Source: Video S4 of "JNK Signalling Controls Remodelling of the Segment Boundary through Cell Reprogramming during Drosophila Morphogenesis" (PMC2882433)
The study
The authors film living Drosophila embryos during dorsal closure, when the two lateral epidermal leading edges meet at the dorsal midline, and follow individual cells where segments meet the leading edge.

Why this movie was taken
It tests JNK signalling. Dominant-negative JNK (Bsk-DN) is driven by ptc-gal4 in the anterior compartment of each segment. βCatenin-GFP (white) is ubiquitous and outlines cells; RFP (green in the lower left panel) marks ptc-gal4 cells. The XML caption calls GFP green, but the frame labels show it white. Top: dorsal overview; red box: enlarged region. Lower left: enlargement with GFP and RFP. Lower right: the same region with hand-coloured cells: yellow, mixer cell; red, posterior intercalating cell; green, anterior intercalating cell. These names come from normal embryos and do not say what the cells do here. The white line is unlabelled. Stacks were generally taken every 5 min; no clock is shown. Scale bars are stated as 10 µm, but none is visible in the frames seen.

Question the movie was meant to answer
How do the positions and contacts of the coloured cells, relative to each other and the leading edge, behave during closure when anterior JNK signalling is reduced?

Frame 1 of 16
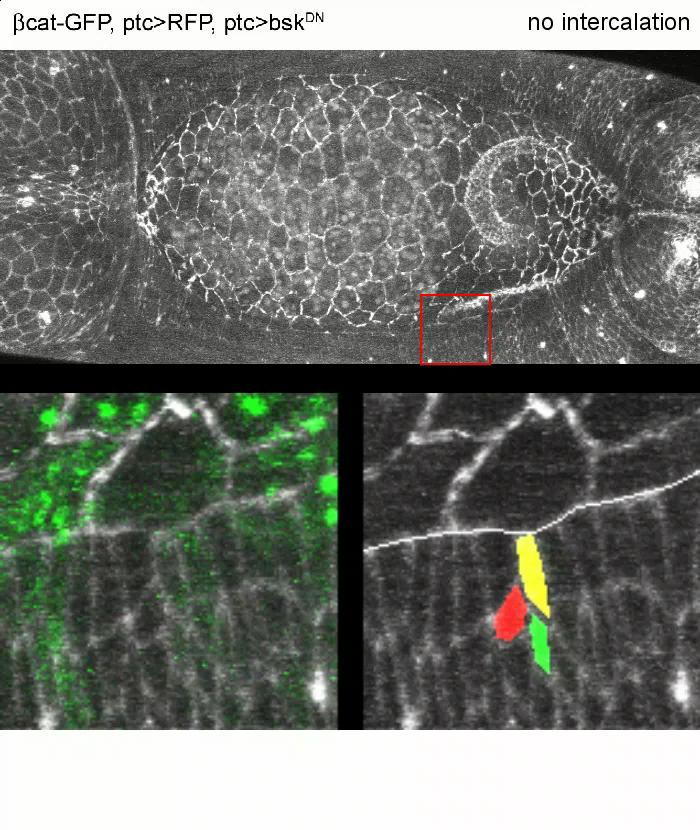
The embryo is in dorsal closure, with two epidermal sheets still far apart across a broad, eye-shaped field of amnioserosa. βCatenin-GFP at the adherens junctions outlines large polygonal amnioserosa cells and narrow epidermal cells, already elongated dorsoventrally beside the enlarged leading edge. Closure is normally driven by amnioserosa contraction and a leading-edge actomyosin cable, followed by zippering at the canthi; JNK signalling in the leading-edge cells supports their cytoskeletal and adhesive programme.

In normal embryos, the mixer cell, of anterior-compartment origin, shifts across the segment boundary, and the intercalating cells insert into the leading edge. Here Bsk-DN, driven by ptc-gal4, tests whether this rearrangement needs anterior JNK activity. RFP is patchy and weak in the epidermis. It is strongest in a stripe anterior to the marked cells and weaker over the mixer-position and anterior intercalating-position cells, but nearly absent from the posterior one, as expected if that cell belongs to the posterior compartment, which ptc does not mark. RFP-channel signal also appears over the amnioserosa, so the driver may act there too; RFP does not itself measure JNK inhibition.

At the start, the mixer-position cell meets the amnioserosa through a narrow dorsal end. The posterior intercalating-position cell lies against its ventral flank and the anterior one just below its ventral tip, both off the edge. To insert, they would have to gain amnioserosa contact and separate the mixer cell from a leading-edge neighbour.

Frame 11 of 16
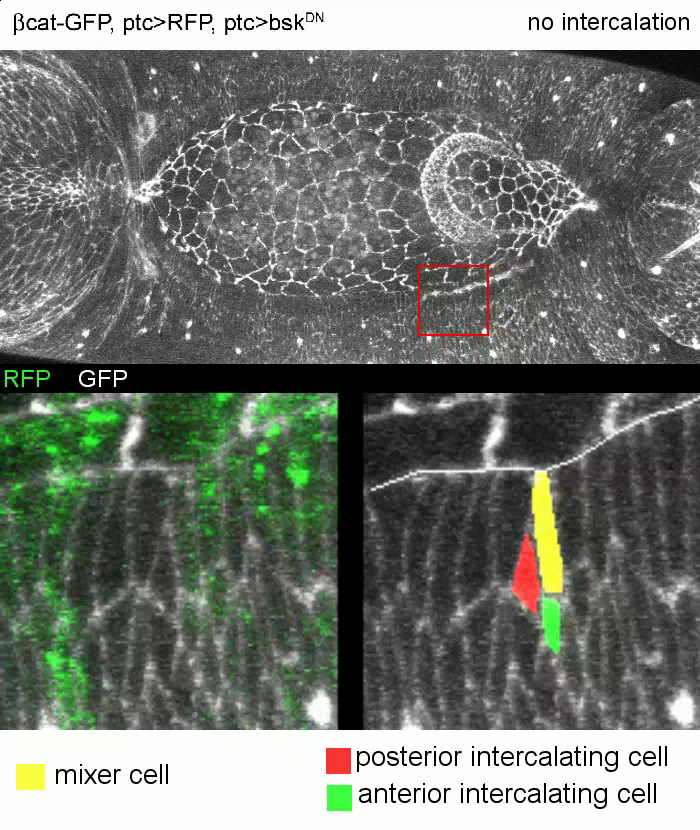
Closure continues without the three marked cells exchanging neighbours at the leading edge. This is the first new image after a held opening picture, so it shows one step of unknown duration. The epidermal sheets have advanced, narrowing the amnioserosa at its widest by at least a fifth, so the tissue forces that drive closure are still working despite Bsk-DN.

The mixer-position cell lengthens dorsoventrally by almost half, as do nearby epidermal cells, but keeps its narrow contact with the amnioserosa. The posterior intercalating-position cell becomes taller and slimmer, yet its dorsal tip ends up slightly farther from the edge. The anterior one stays beneath the mixer's ventral end and also lies farther from the edge as the mixer stretches. These cells therefore change shape within conserved contacts, probably through tissue-wide tension and their own cytoskeletal elongation.

RFP again covers the mixer-position and anterior intercalating-position cells, and the anterior stripe, but hardly the posterior intercalating-position cell, consistent with a ptc-negative posterior compartment between two ptc domains. Reduced JNK may prevent the junction remodelling needed for insertion, though delay remains possible at this stage.

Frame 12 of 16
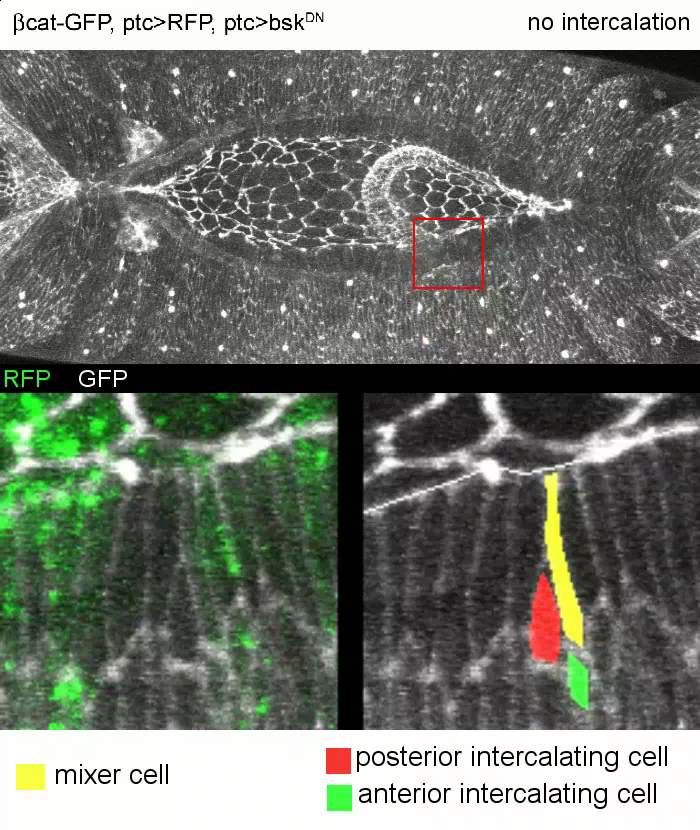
Closure has moved well ahead, yet neither intercalating-position cell has entered the leading edge. The amnioserosa is roughly 40% narrower at its widest, its cell apices are smaller, and epidermal seams extend from both canthi. Amnioserosa contraction and zippering therefore probably continue with little need for this rearrangement. The change is large for one step, but without a clock it gives no rate.

The mixer-position cell is again almost half longer and thinner, with its dorsal end still at the amnioserosa. The posterior intercalating-position cell lengthens by only about 15%, though it broadens and its outline grows by more than half, so its tip falls clearly farther behind the edge. The anterior one barely changes length and stays below the mixer. Dorsoventral elongation is thus concentrated in the edge-contacting cell, carrying the edge away from the other two.

A simple delay now looks less likely. Junction remodelling probably fails when anterior JNK is reduced, although cell elongation persists; incomplete inhibition could explain the latter.

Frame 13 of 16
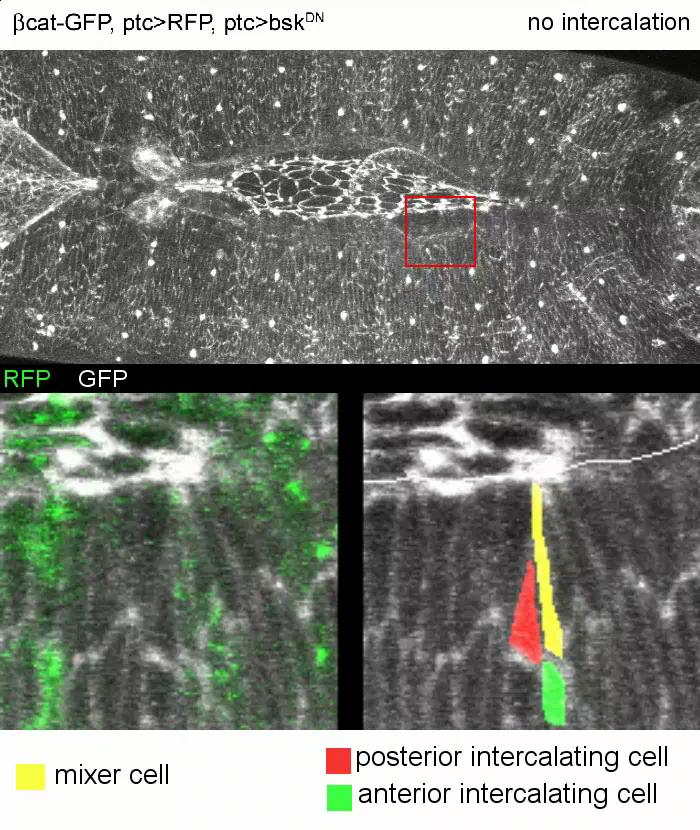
The epidermal sheets draw close to the midline, and the chance to intercalate is running out. The amnioserosa narrows by almost half at its widest and shortens from both canthi, its cell apices now small and stretched along the embryo. Contraction and zippering therefore still work. Amnioserosa outlines have gone from beside the mixer's dorsal end on its posterior side, so the posterior seam is probably about to reach it. The dense βCatenin there fits junctions crowded together by this compression.

The mixer-position cell stops lengthening but thins, keeping a very narrow dorsal end at the edge. The posterior intercalating-position cell lengthens slightly and tapers, bringing its tip about a fifth nearer the edge, still farther away than at the start. It still lies against the mixer's flank, with other epidermis between it and the amnioserosa. The anterior one remains beneath the mixer. Elongation without a new edge contact again suggests failed junction remodelling, although a very late insertion is not excluded.

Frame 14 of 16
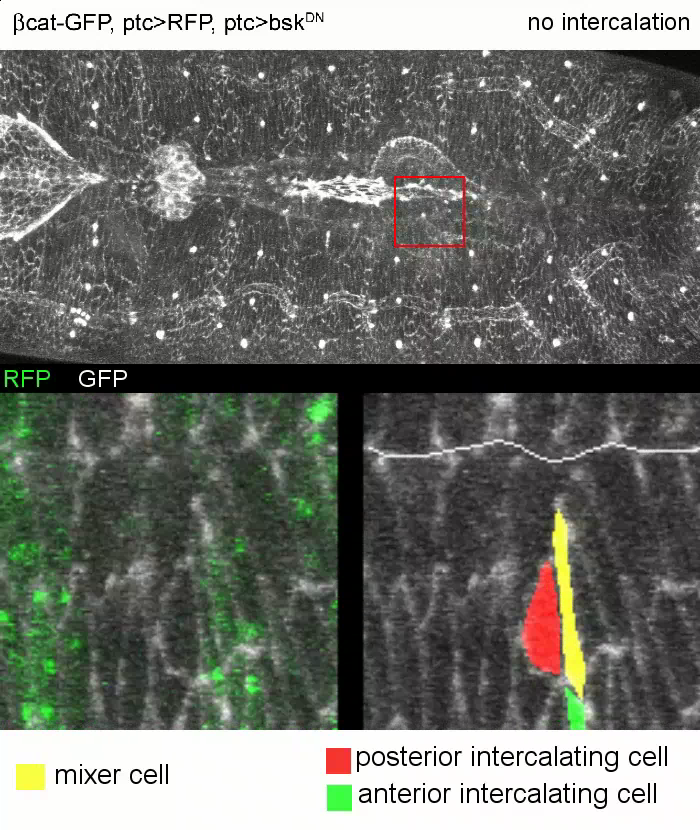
The two epidermal sheets now meet at the midline beside the marked cells, so closure passes this segment without either intercalating-position cell having entered the leading edge. The amnioserosa has collapsed to a thin strip of crowded cells, mostly anterior to them, and the drawn line now runs between opposed epidermal sheets, so it probably marks the new seam.

The mixer-position cell is traced only about a tenth longer, and its traced tip stops well short of the seam, at a bright junctional spot with no clear outline above it. Its narrow dorsal end may be too thin or faint to follow, or neighbours may have closed over it; this frame alone cannot tell. If the cell does still reach the seam, it is stretched more than its trace shows.

The posterior intercalating-position cell lengthens, and its outline grows by about 70%, yet its tip is again as far from the edge as it was two steps earlier. It spreads without gaining ground. The anterior one remains under the mixer. With the amnioserosa interface gone here, late insertion is very unlikely, favouring failed rearrangement over delay.

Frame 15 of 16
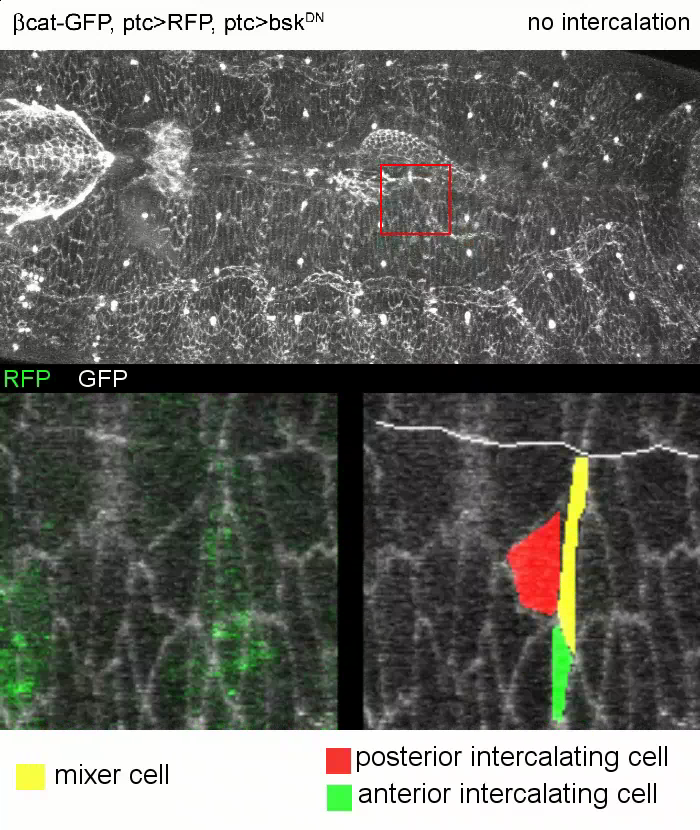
The epidermis has sealed over almost all of the amnioserosa, leaving scattered bright remnants along the midline, and the arrangement beside the marked segment boundary remains unrearranged. The mixer-position cell's trace is barely longer, but its tip now meets the seam, which favours a dorsal end too faint to trace in the last frame, though brief loss and recovery of contact cannot be excluded. The distance from its ventral end to the seam is nearly a fifth shorter than before, so if contact persisted, the cell has already begun to shorten.

The posterior intercalating-position cell broadens and shortens slightly into a polygon. Its tip lies about a third nearer the seam but still below it, with other epidermis between. The anterior one still adjoins the mixer's ventral end. The shortening and broadening may reflect easing dorsoventral tension as the sheets join.

RFP again lies along the mixer, over the anterior intercalating-position cell and to their posterior, but is nearly absent from the posterior intercalating-position cell. If RFP reports Bsk-DN faithfully, that cell fails to insert despite little inhibition of its own, hinting that anterior neighbours must help.

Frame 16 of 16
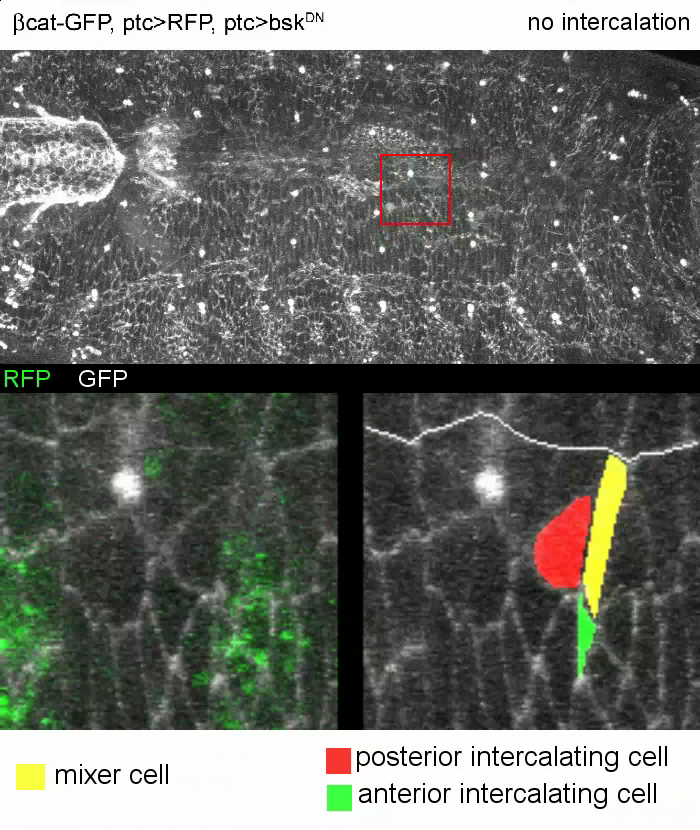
Dorsal closure finishes with neither intercalating-position cell at the midline. The last bright amnioserosa remnants beside the marked cells fade as the seam becomes continuous, probably as that tissue passes beneath the epidermis, out of the imaged plane.

All three marked cells shorten dorsoventrally by about 10–20%, the mixer-position cell most, and it broadens while its wider dorsal end stays on the seam. This supports easing of dorsoventral stretch after the sheets join. The posterior intercalating-position cell rounds, and its tip comes about a third nearer the seam, which only returns it to roughly its starting distance from the edge. Other epidermis still separates them, and an unmarked neighbour just anterior is also a broad polygon, so the relaxation is not special to this cell. The anterior one remains at the mixer's ventral end.

RFP marks the mixer's ventral part, the anterior intercalating-position cell and the anterior compartment behind them, but scarcely the posterior intercalating-position cell. Closure can thus finish without this rearrangement, which probably needs anterior JNK activity, perhaps for junction remodelling. One boundary cannot exclude an indirect effect through the amnioserosa.

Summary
In dorsal closure, two epidermal sheets are drawn over the amnioserosa by its contraction and a leading-edge actomyosin cable, then zippered from both canthi. Normally, cells at segment boundaries also rearrange and join the edge. Here Bsk-DN in ptc cells is meant to reduce JNK signalling, and the sheets join without that rearrangement at the marked boundary.

Frames 1–10 hold one image, so the movie has seven time points. In frame 1 the amnioserosa is broad. By frame 11 it has narrowed by at least a fifth, and in frames 12–13 it shrinks sharply as its cells crowd and seams extend. The sheets meet beside the marked cells in frame 14, and the last bright amnioserosa remnants there fade by frame 16.

The mixer-position cell roughly doubles in dorsoventral length by frame 12 and thins in frame 13; its trace is longest in frame 15, about 2.4 times the start. It then shortens and widens by frame 16, probably as tension eases. The two intercalating-position cells change shape behind it. Without a clock or a known frame spacing, times can be given only as frame numbers.

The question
Neither intercalating-position cell reaches the leading edge, and the three cells keep their order. The posterior one stays on the mixer's flank. Its dorsal tip falls behind the edge (frames 11–12), gains a little (13), falls back (14), then nears the seam (15–16), ending about as far away as it began. The anterior one stays at the mixer's ventral end, farther from the edge or seam than at the start. The mixer-position cell holds the edge (frames 1–13) and the seam (frames 15–16); its traced tip fell short only in frame 14.

The companion wild-type movie (Video S2) behaves differently: the anterior intercalating cell touches the edge by about 65 min and the posterior one by about 74 min, while the amnioserosa is still open. With the JNK kinase Hep raised in the same compartment (Video S5), the authors label eight intercalations. The movie answers clearly for this boundary, and together these movies support a need for anterior JNK. It remains one boundary, JNK activity is not measured, and any compartment crossing by the mixer-position cell cannot be judged.

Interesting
1. The shape changes are nearly the reverse of normal. In Video S2 the mixer cell stays short and the posterior intercalating cell roughly doubles in length as it inserts as a thin strip; here the mixer-position cell more than doubles in length, and the posterior one instead ends broad, its outline about three times larger. The mixer-position cell may thus behave like an ordinary edge cell, not reprogrammed as a mixer. The shape difference is fairly certain for these examples, its meaning uncertain. Mixer-fate markers such as Engrailed, and junctional myosin, with and without Bsk-DN, would test this.

2. The posterior intercalating-position cell carries little RFP in any frame, as expected of a posterior-compartment cell, whereas RFP marks the mixer-position and anterior cells. Its failure to insert may therefore be non-autonomous. Confidence is moderate, because RFP is patchy and may miss weak driver activity. A JNK reporter such as puc-lacZ, and Bsk-DN confined to single-cell clones, would test it.

3. RFP-channel signal also appears over the amnioserosa (frames 1–12, weaker in 13). Bsk-DN there could affect edge tension and so insertion, although yolk autofluorescence could contribute: in the wild-type movie (Video S1) the actin-CFP channel also shows signal there. The signal is clear, its origin uncertain. RFP-free control embryos and amnioserosa-only Bsk-DN would separate these explanations.

